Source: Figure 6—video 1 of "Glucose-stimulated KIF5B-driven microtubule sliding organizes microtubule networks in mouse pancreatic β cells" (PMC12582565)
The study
The authors ask how the microtubule network of insulin-secreting β cells is arranged, and whether already formed microtubules are moved by motor proteins, using live imaging, photobleaching and motor perturbation.

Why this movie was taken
It compares microtubule behaviour at two glucose levels. MIN6 cells (mouse insulinoma line) express mEmerald-tubulin, which labels microtubules; images are inverted grayscale, so microtubules are dark. Top row (A): cell kept in 2.8 mM glucose. Bottom row (B): cell pre-incubated in 2.8 mM, then stimulated with 20 mM glucose. Left, whole cell; right, enlarged area. Two large regions of each cell were bleached with a 405 nm laser, leaving an unbleached 'fluorescent belt' about 5 µm wide; cyan lines mark the edges of the bleached areas. Spinning disk confocal maximum projections of the ventral layer (about 1 µm), 10 s between frames. The movie opens before bleaching; the post-bleach clock (min:s) reaches 04:10. Scale bar 5 µm.

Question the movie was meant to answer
Do labelled microtubules move from the belt into the bleached areas, and does this differ between low and high glucose?

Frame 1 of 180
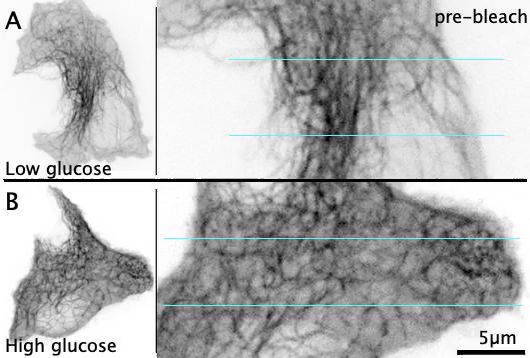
These MIN6 β cells build their microtubules from αβ-tubulin dimers, some carrying mEmerald, so the signal reports total polymer plus a haze of free dimers. In β cells, earlier work describes a mostly non-radial network, much of it nucleated at the Golgi, which serves as track for insulin granules and also limits how many reach the membrane for secretion. Glucose is known to remodel this network, with faster turnover and loss of some microtubules at the periphery.

An array can be rearranged by growth and shrinkage at microtubule ends, or by motors pushing whole polymers; kinesin-1 does this in several other cell types. Bleaching should separate the two: polymer growing in the bleached zones would draw largely on darkened dimers, whereas a well-labelled microtubule emerging from the belt would mean that existing polymer had moved.

Both networks are still fully labelled, and polymer runs uninterrupted across the future belt edges. The low-glucose cell packs roughly parallel microtubules through its narrow waist, fanning into the wider lobes, with sparser filaments along one margin. The high-glucose cell holds a curving, interlaced mesh, densest near its blunt tip. Neither shows one clear aster. With one cell each, this contrast may reflect cell shape as much as glucose, and nothing yet reports movement.

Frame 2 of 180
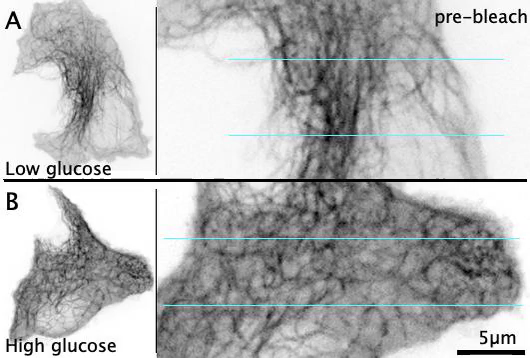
Neither microtubule network visibly changes here: in both cells the same filaments, crossings and dense bundles stay in place, and the label still reads pre-bleach. This is most likely the same exposure shown again, since about four minutes imaged every 10 s gives far fewer time points than the movie's 180 frames. The stillness therefore cannot be taken as evidence that the microtubules are stable or that motors are idle. In living cells, dynamic microtubule ends typically grow by a micron or more in 10 s, so a real interval would probably show some shifts. Both cells remain at their fully labelled baseline, and any difference in microtubule transport between low and high glucose is still untested.

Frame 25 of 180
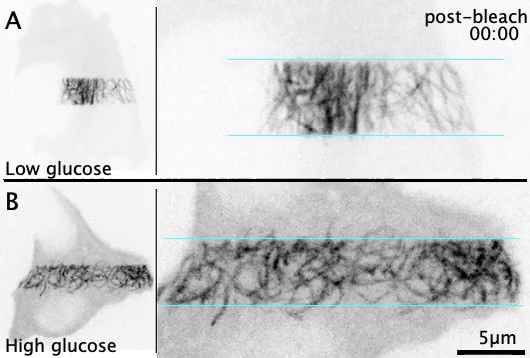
Photobleaching has now turned each network into a test of transport. The 405 nm light destroyed mEmerald fluorescence on both sides of the belt, and the straight cut-offs fit optical erasure rather than depolymerization, so the darkened polymer is probably still there as track. Free dimers diffuse through the cytosol within seconds, so many were probably bleached too. That would thin the haze and help the belt filaments stand out, though display contrast also seems rescaled.

The low-glucose cell keeps its parallel bundles cut close to the edges, with only a faint stub beyond them, and its belt still largely matches its pre-bleach pattern. The high-glucose belt matches its own pre-bleach pattern much less well, so its filaments had probably already shifted while the bleaching was done. Several short ones also cross the edges, one by about 1.5 µm. That earlier sliding could have carried them out, but uneven bleaching at the boundary could leave the same stubs. Because this is the zero point, these crossings are the baseline; only further extension or new arrivals would show movement.

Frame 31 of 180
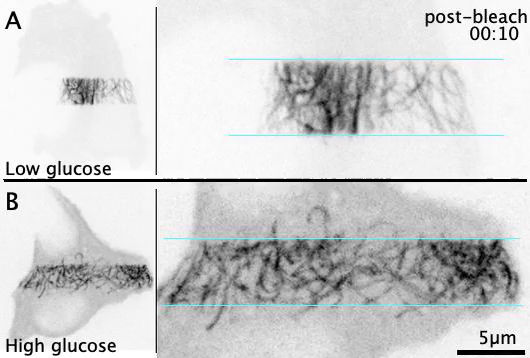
The high-glucose cell is already moving labelled polymer out of its belt. Within 10 s, a hooked microtubule with about 3.6 µm of contour rises roughly 2.4 µm into the bleached zone, where at most a faint 1 µm stub stood, and a nearby straight one projects just over 1 µm. The long filament on the opposite side bends and advances only slightly, while a faint arc there is largely lost, so the traffic is not uniformly outward.

The hook gains contour at 0.25 µm/s or more. That suits kinesin-driven sliding but equally plus-end growth, which averages about 0.4 µm/s in glucose-stimulated INS-1 β cells (PMC4195697), so speed alone cannot decide. Its clear label favours sliding, since new polymer should be dimmer, though the residual haze suggests some fluorescent dimers remain. Its tight curl suggests a filament pushed from behind while its front meets resistance, probably by motors anchored to the cortex or other microtubules.

The low-glucose cell keeps its thick bundles in place and sends nothing new across either edge. Its sparse marginal filaments do shift and bend, so that network is not frozen.

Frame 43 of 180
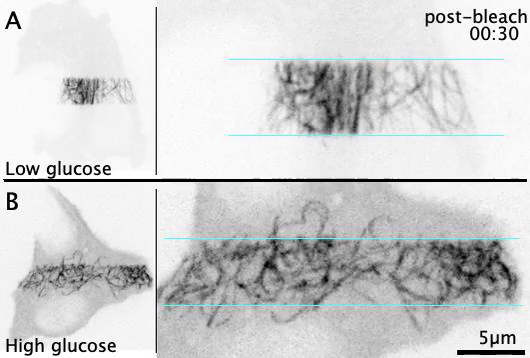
The high-glucose cell keeps exporting labelled polymer, now across both belt edges. The hooked microtubule barely gets farther from the belt over these 20 s, but its contour lengthens: the hook becomes an arch, then a loop whose far side runs sideways to meet the neighbouring straight filament. Continued feeding of polymer along a curved path fits motor-driven sliding, though tip growth could also lengthen it and two crossing filaments could mimic one. A new filament reaches more than 2 µm out by 00:20 and curls by 00:30. By then a hook and a straighter filament also cross the opposite edge.

Inside this belt, a long diagonal strand becomes distinct and gaps open in the mesh. Whole-filament movement probably contributes, since filaments swing and bend along their length, but shrinkage could also open gaps.

The low-glucose cell holds its parallel bundles in register with the edges. Its marginal filaments still rearrange, yet only a faint, pre-existing stub lies outside, so local motion is producing little net export.

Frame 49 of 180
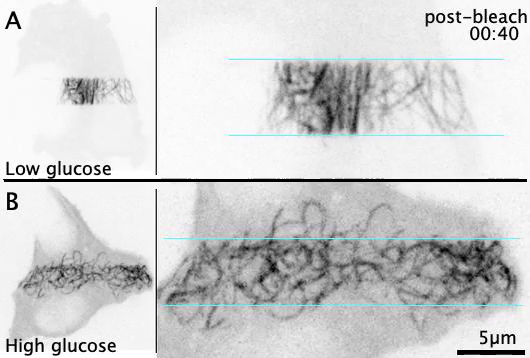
The high-glucose cell goes on pushing labelled microtubules outward, and they bend as they go. The filament that had begun to curl at 00:30 now rounds into a full hook about 2.5 µm from the belt, its apex roughly 1 µm farther out, while the straight neighbour of the first loop also gains ground. That loop stays put, so each microtubule probably moves in bouts as motors engage and release. Across the opposite edge, a hook broadens into a rounded arc, a straight filament becomes kinked, and other arcs appear.

Inside the belt, the long diagonal strand loses its straight course and wavy filaments now span that gap. Such bending along the length implies forces acting on existing polymer, which tip growth alone would not readily produce, though growth may still lengthen some ends.

The low-glucose cell keeps its bundles in register. Its marginal filaments shift slightly, but no new labelled polymer crosses an edge, and the stub remains faint.

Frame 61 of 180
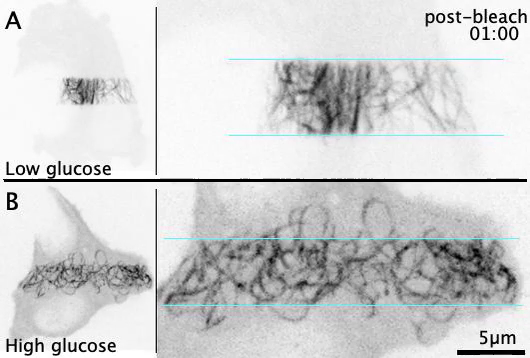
The high-glucose cell is now bending exported microtubules back on themselves, so distance from the belt understates how much polymer has moved. The hook from 00:40 closes into an arch by 00:50. Its crest gains under 1 µm, but its far leg runs back almost to the belt, adding roughly 3 µm of contour in 10 s. That pace is open to either mechanism: plus ends in glucose-stimulated INS-1 β cells grow at about 0.4 µm/s (PMC4195697). The well-labelled near leg and crest point to existing polymer fed out of the belt, while the fainter far leg could include new growth or a shift in focus. By 01:00 the crest has stopped advancing. Microtubules are stiff, so an arch of about 1 µm radius implies sustained force, probably pushing against a restrained front.

The straight neighbour of the first loop is also swept into a curve against it. Across the opposite edge, a short filament newly emerges and a kinked one reaches farther out. Inside the belt, a thick wavy strand prominent at 00:50 breaks up into a looser mesh by 01:00.

The low-glucose cell still only rearranges its marginal filaments, without clear export.

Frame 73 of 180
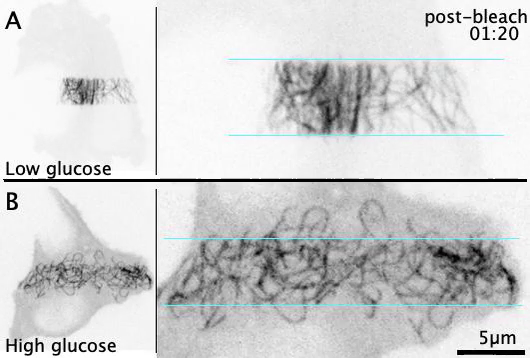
The high-glucose cell is now coiling its exported microtubules rather than carrying them deeper. The tall arch keeps its crest about 3 µm from the belt, but its far leg detaches from the belt side, curls inward by 01:10 and closes into a loop under 2 µm wide by 01:20. Microtubules are springy, so a free filament should straighten; tightening instead implies continued motor force against a held or obstructed segment. The neighbour bent against the first loop at 01:00 gives way to a straight, oblique filament at 01:10, which curves again by 01:20. It may have recoiled when a motor or contact let go, though a different filament could have slid in.

Delivery has not stopped: a new filament projects about 1 µm nearer the blunt tip by 01:20, and an arc across the opposite edge deepens. Inside the belt, the mesh is rearranged at each exposure, and a long oblique strand appears.

The low-glucose cell keeps its bundles in register, with only slight marginal shifts and no clear export.

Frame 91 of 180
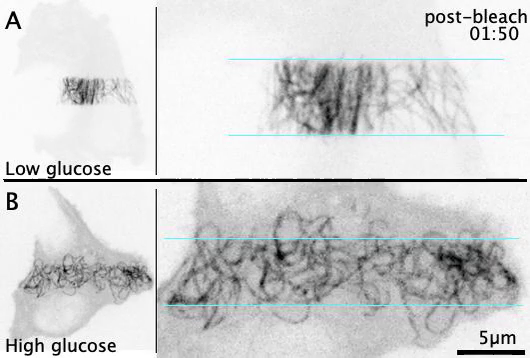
The high-glucose cell now loses some of its exported polymer even as more is pushed out, so the amount lying outside the belt stops climbing. The tightly coiled loop uncurls to an open hook by 01:30, as a bent elastic filament would if its far end were released. Its crest holds near 3 µm through 01:40; by 01:50 only a faint, low arch remains there. Motors may have dragged it back, but shrinkage or loss of focus could also remove it.

Nearby, the first loop collapses by 01:30 into oblique filaments. A broad arch builds beside them and by 01:50 is a strongly labelled, rounded loop about 2 µm out, rooted in a dense strand inside the belt. Such strong label favours sliding of existing polymer over new growth. A new arch also appears at the end away from the blunt tip, and an arc across the opposite edge enlarges.

The low-glucose cell keeps its bundles in register; only faint submicron tips cross the edges, too little to count as clear export.

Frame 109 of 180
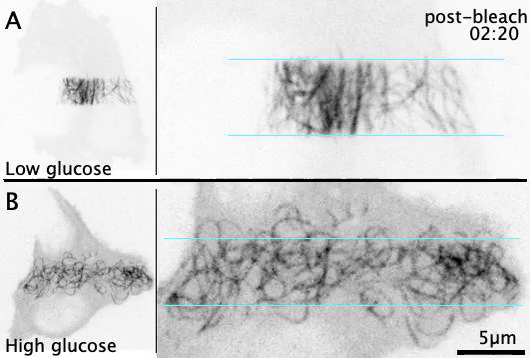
The high-glucose cell keeps reshaping its exported microtubules, and some label now lies apart from the belt. The strong loop from 01:50 becomes lumpy by 02:00 and rounds again at 02:10. By 02:20 it is a lower arch with a separate curl above it, so its filaments are probably being pushed and released by turns. Beside it, the angular arch gives way to short pieces 1–2.5 µm out, with no visible link to the belt. These could be severed or short microtubules carried by motors, or parts of longer filaments whose bases are bleached or out of focus.

Across the opposite edge, a hook pushes out by 02:10, then partly draws back, while a larger loop opens into a broad arc. A second arch joins the one away from the blunt tip. Inside the belt, a dense strand lines up across it by 02:10, likely from filaments sliding together.

The low-glucose cell bends its marginal filaments but also begins a slow export: one faint tip beyond the bundles lengthens from about 0.5 to 1 µm between 01:50 and 02:20, while the old stub across the other edge disappears. That creep, near 0.015 µm/s, is far below usual plus-end growth, and its weak label could mean slow sliding or a stalling end.

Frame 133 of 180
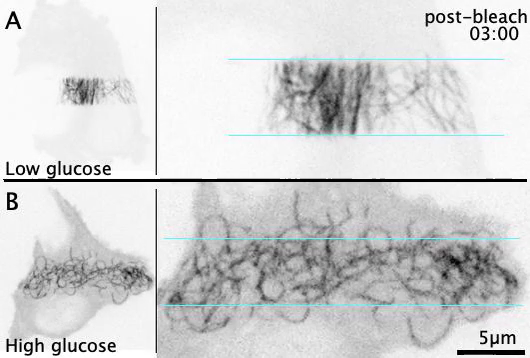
The high-glucose cell now shows both the elasticity of its microtubules and the force that keeps bending them. By 02:30 the separate curl above the strong arch is replaced by a nearly straight filament about 3 µm from the belt. A stiff polymer would spring open this way once motors or obstacles let go, though a different filament could have slid in. It then makes little headway for 30 s while the arch beneath it flattens. The short pieces nearby also stay roughly in place, so they are probably caught or anchored rather than steadily carried.

Elsewhere export continues. Across the opposite edge, the broad arc meets a straight filament beside it at 02:30, and by 02:50 they make one smooth, strongly labelled U about 3 µm deep. Its arms stop short of the belt and its curve follows the cell margin just inside it, so it is probably displaced polymer confined by the membrane, though two filaments may overlap. The arch away from the blunt tip rises. The dense strand across the belt sends a filament almost 2 µm out at 02:30, then loosens by 03:00, so its alignment was transient.

The low-glucose cell's bundles hold register. Its faint tip withdraws by 03:00, while one marginal filament pokes about 0.4 µm across an edge, still very little export.

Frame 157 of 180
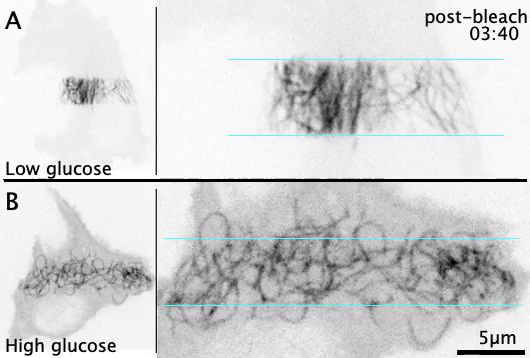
The high-glucose cell keeps exporting microtubules unevenly: some loops grow while neighbouring filaments stay parked. The straight filament about 3 µm out holds its place through 03:40, though fainter, while the arch beneath it rises by 03:10 and then flattens along the belt edge. It is probably anchored or no longer engaged by active motors; the fading could be imaging bleach. Nearby, a low arch swells into a loop about 1.3 µm out, whereas the loop away from the blunt tip keeps its height, so the force acts locally. Across the opposite edge, the deep U holds its depth and span against the cell margin, and the arc farthest from the tip collapses into short segments by 03:10. Beside the U, a straight filament lengthens slowly from under 1 µm to about 1.5 µm, a pace that growth or slow sliding could give. Inside the belt, a thick curved strand forms at 03:10 and thins by 03:40, another transient alignment.

The low-glucose cell puts out a filament below its thick bundle: a short tip at 03:20 reaches about 1 µm by 03:30. At 03:40 its strongest label lies 0.6–1 µm out, with a weaker stretch toward the belt, as if a labelled piece had moved outward. The faint tip at the other edge re-extends by 03:30 and shortens again. Transport there is low rather than absent, but the bundles still hold register.

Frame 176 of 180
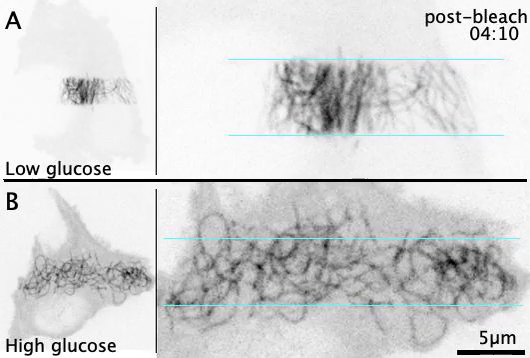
The high-glucose cell is still sliding and bending its microtubules four minutes after bleaching, so transport has not stopped, although successive exposures now resemble each other more than in the first minute. The swollen loop stays arched at 03:50, opens at 04:00 and by 04:10 leaves an oblique filament, probably as one leg is released or retracts. Beside it, a long filament runs out of the belt at 03:50, making a straight crossing that soon fragments or leaves focus. Across the opposite edge, the slowly extending straight filament reaches about 2 µm, while the deep U narrows without advancing. The straight filament about 3 µm out remains parked, which again fits anchorage.

The low-glucose cell's lower filament reaches about 1.4 µm at 03:50, then falls back to about 1 µm, with its labelled stretch visibly separated from the belt. A detached piece that shifts out and back fits a short sliding microtubule better than growth from the edge, though focus could hide its base. The tip at the other edge re-extends to about 1 µm, where it had stood earlier. Its bundles hold register, so export is slight rather than absent. The contrast supports glucose-stimulated sliding, but one cell each, with differing architecture and no motor perturbation, cannot establish the cause. Such reshuffling could help reposition tracks for insulin granules.

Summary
MIN6 β cells build a microtubule network that motors can push and bend as well as one that grows and shrinks. Before bleaching, the low-glucose cell held roughly parallel bundles, the high-glucose cell an interlaced mesh. Bleaching left each with a labelled belt whose polymer could be followed.

The high-glucose cell moved polymer out almost at once: a hook reached about 2.4 µm by 00:10. Exported filaments then arched and looped (by 01:00), coiled (01:20), uncurled or vanished (01:30–01:50) and formed new loops across both edges (02:20–03:00). Labelled polymer outside the belt roughly doubled by about 01:20 and then levelled off, so later export was matched by loss or return. It stayed mostly within about 3 µm of the belt, and filaments inside kept rearranging through 04:10. Sliding by motors, perhaps kinesin-1, probably drove this, with some end growth.

The low-glucose cell kept its bundles in register. Marginal filaments bent noticeably; one faint tip reached about 1 µm by 02:20, withdrew and returned, and a second filament emerged at 03:30.

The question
Yes, in these two cells: labelled microtubules leave the belt abundantly in high glucose and only marginally in low glucose. Frame 31 shows early export; frames 61, 109 and 176 show it on both sides while low-glucose bundles stay in place.

The movie answers the movement question fairly clearly, but the glucose question only partly. Strong label, buckling and labelled pieces lying apart from the belt favour sliding. Speed does not: contours gained about 0.3 µm/s, and plus ends in INS-1 β cells grow at about 0.26 µm/s in low and 0.42 µm/s in high glucose (PMC4195697). Faster growth in high glucose could therefore add to the contrast. In the paper's companion bleaching movies, a control cell exports microtubules much as here, whereas cells depleted of KIF5B (a kinesin-1) export far fewer, making kinesin-1 a strong candidate. Other work reports that its heavy chain is phosphorylated at low glucose and dephosphorylated at high glucose, with phosphorylation linked to lower activity (PMC9305484). A few stubs already crossed the high-glucose edges at the zero point (frame 25). One cell per condition, with different architecture and no motor perturbation here, cannot establish glucose or a particular motor as the cause.

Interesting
1. Exported microtubules loop and stall near the belt. Local anchors or opposing motors may turn transport into bending and mixing rather than long-range delivery; near the blunt tip, the deepest loop simply runs up against the cell margin. I am confident of the looping, unsure of the cause elsewhere. Test: image motors, cortical anchors and the membrane beside photoconverted microtubules, then cut loops by laser and watch recoil.

2. In low glucose, thick bundles stay in register while thinner marginal filaments bend. Crosslinking could hold bundles against motors, so architecture may limit sliding as much as motor activity; sliding hidden inside a uniformly labelled bundle would show only at the edges, where little emerged. Moderately sure of the difference; the explanation is a guess. Test: follow one cell through a glucose step, and deplete bundling proteins in low glucose.

3. A dense patch near the high-glucose cell's blunt tip persists to 04:10, yet the filament pattern within it changes as fast as in the surrounding mesh, losing most resemblance within 30–60 s. It is probably a place where moving filaments crowd against the cell end rather than a frozen, stabilized population. Moderate confidence, since single filaments cannot be resolved there. Test: photoconvert a spot within it and watch it disperse, stain for stable tubulin, and check for insulin granules or secretion sites.

